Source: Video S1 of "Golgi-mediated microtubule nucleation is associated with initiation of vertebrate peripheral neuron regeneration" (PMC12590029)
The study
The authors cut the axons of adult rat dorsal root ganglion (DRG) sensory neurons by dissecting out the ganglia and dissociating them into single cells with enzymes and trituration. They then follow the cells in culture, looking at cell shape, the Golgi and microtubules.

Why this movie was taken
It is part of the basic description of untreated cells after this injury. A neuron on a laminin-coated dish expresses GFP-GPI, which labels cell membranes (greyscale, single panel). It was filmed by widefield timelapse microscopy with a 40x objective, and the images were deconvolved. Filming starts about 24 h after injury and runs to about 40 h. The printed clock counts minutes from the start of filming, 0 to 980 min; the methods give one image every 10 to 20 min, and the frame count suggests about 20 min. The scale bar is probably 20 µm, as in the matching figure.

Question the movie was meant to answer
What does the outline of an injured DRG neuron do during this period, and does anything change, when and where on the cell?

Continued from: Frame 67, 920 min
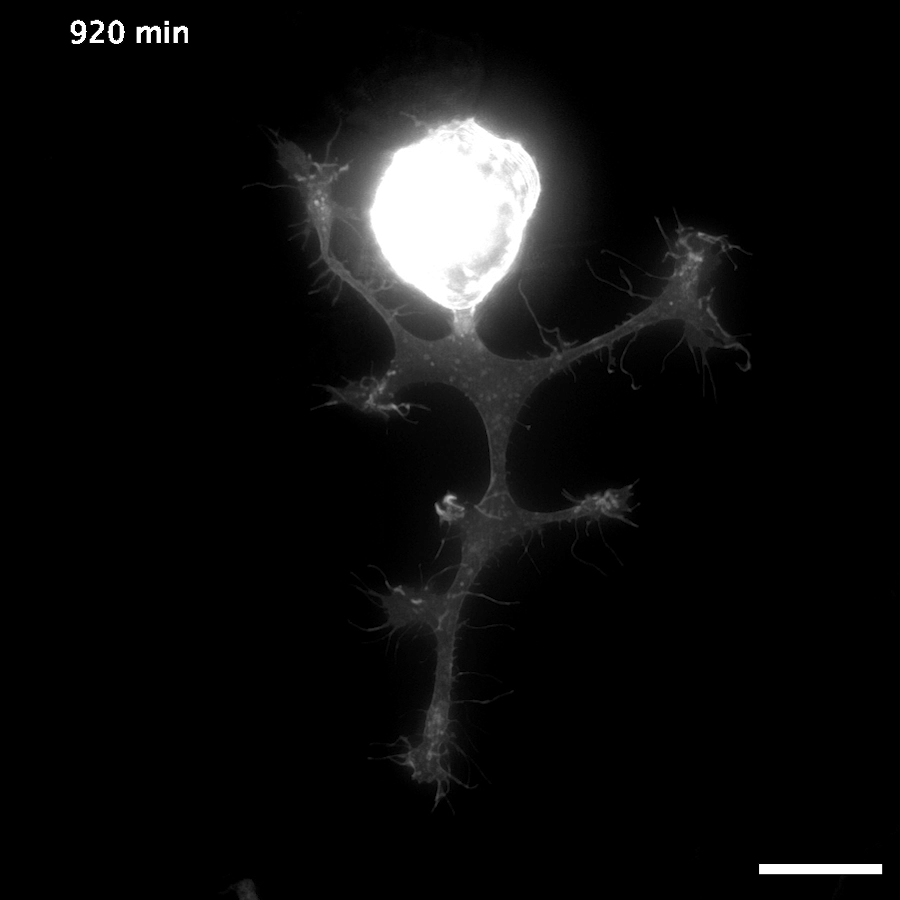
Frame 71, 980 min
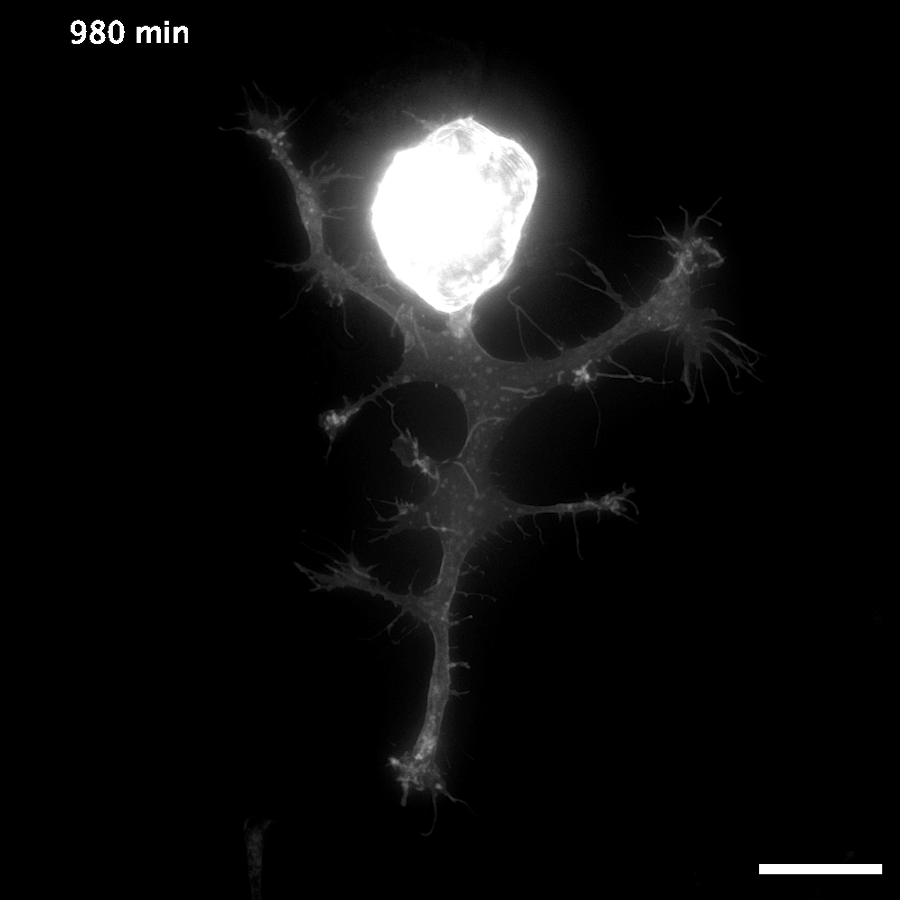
The neuron ends the movie, about 40 h after injury, still elaborating its arbor from one stem, with growth shifting among tips. The leading cone gains only about 2 µm in the hour. The lamella behind it extends into a branch about 20 µm long, mostly after 940 min, and the cone beside the soma advances about 7 µm. The split proximal cone keeps both lobes without clear advance, while its shaft sprouts a flat patch by 960 min that contracts into a filopodial tuft. The junction sprout thins to a stalk with a compact tip.

The shaft between the two main branch points widens from about 3 to 6 µm, probably as membrane and cytoplasm accumulate and the webs merge.

The larger of the two opposed shaft sprouts thins and stalls, while the site opposite keeps making transient lamellae and filopodia at 940, 960 and 980 min. Early size therefore did not settle their fate; branch identity remains open, and no single axon is established.

A separate process, probably another neuron's neurite, advances about 10 µm from beyond the field.

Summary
An injured sensory neuron must rebuild polarity from a rounded soma. Cortical tension, weak protrusion and adhesion to laminin probably set its outline until one site gains enough support to grow. From 0 to about 540 min this neuron stayed near 30 µm across while bulges, a knob and lobes came and went, none extending as a neurite; one lower flank lobe lasted as a corner. By 560 min, about 33 h after injury, fine processes emerged at that corner, where the flank meets the base. A small growth cone was there by 580 min and left a narrow shaft by 660 min. By 780 min the neurite had a leading cone and two proximal branches, one from a split growth cone and one from a new bud on the shaft. The leading cone advanced near 18 µm/h on average until about 860 min, then slowed to about 5 µm/h or less as side sprouts spread, thinned and recovered. At 980 min the arbor reached about 80 µm from the soma, still through one short stem. GFP-GPI reports membrane only, so the roles of actin, microtubules and Golgi remain inferred.

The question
The outline of this neuron changes in two phases. The soma is unpolarised for about nine hours, remodelling locally (0 and 380 min). It then breaks symmetry at one basal site between 540 and 560 min, and by 660 min has a shaft and growth cone. Later change is mainly in the neurite, which branches (860 and 980 min), while the soma lengthens slightly toward its stem. The movie answers clearly what changed, when and where in this cell. It answers only partly for injured DRG neurons in general, because it shows one cell. It does not show what chose the site, or whether any branch becomes an axon.

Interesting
1. The soma makes no second neurite in the 420 min after the first, although the arbor sprouts repeatedly. A thin spike on its opposite shoulder, present from 580 min, never forms a growth cone. The first neurite may inhibit other sites or take most of the supply. I am confident of the observation, but not of the cause. Laser-cutting the stem would test whether another site then grows.

2. The neurite starts at a corner of the soma that can be followed back to the flank lobe of 20 min, through the small lobe of 380 min. Lasting adhesion or cortical organisation there may have prepared the site. Confidence in the continuity is moderate, because the corner was weak around 420 min and the cell moved; confidence in the cause is low. The saturated mass also shifts about 3 µm away from that side between 0 and 380 min, which rotation, thickness or focus could explain. Imaging adhesions, Golgi and microtubules at such corners in many cells would test it.

3. The stem shortens from about 11 to 4 µm while the soma moves toward the branch point and lengthens along the stem from about 28 to 31 µm. Arbor traction probably pulls it; confidence is moderate. Traction force microscopy, or cutting distal branches and measuring recoil, would test this.

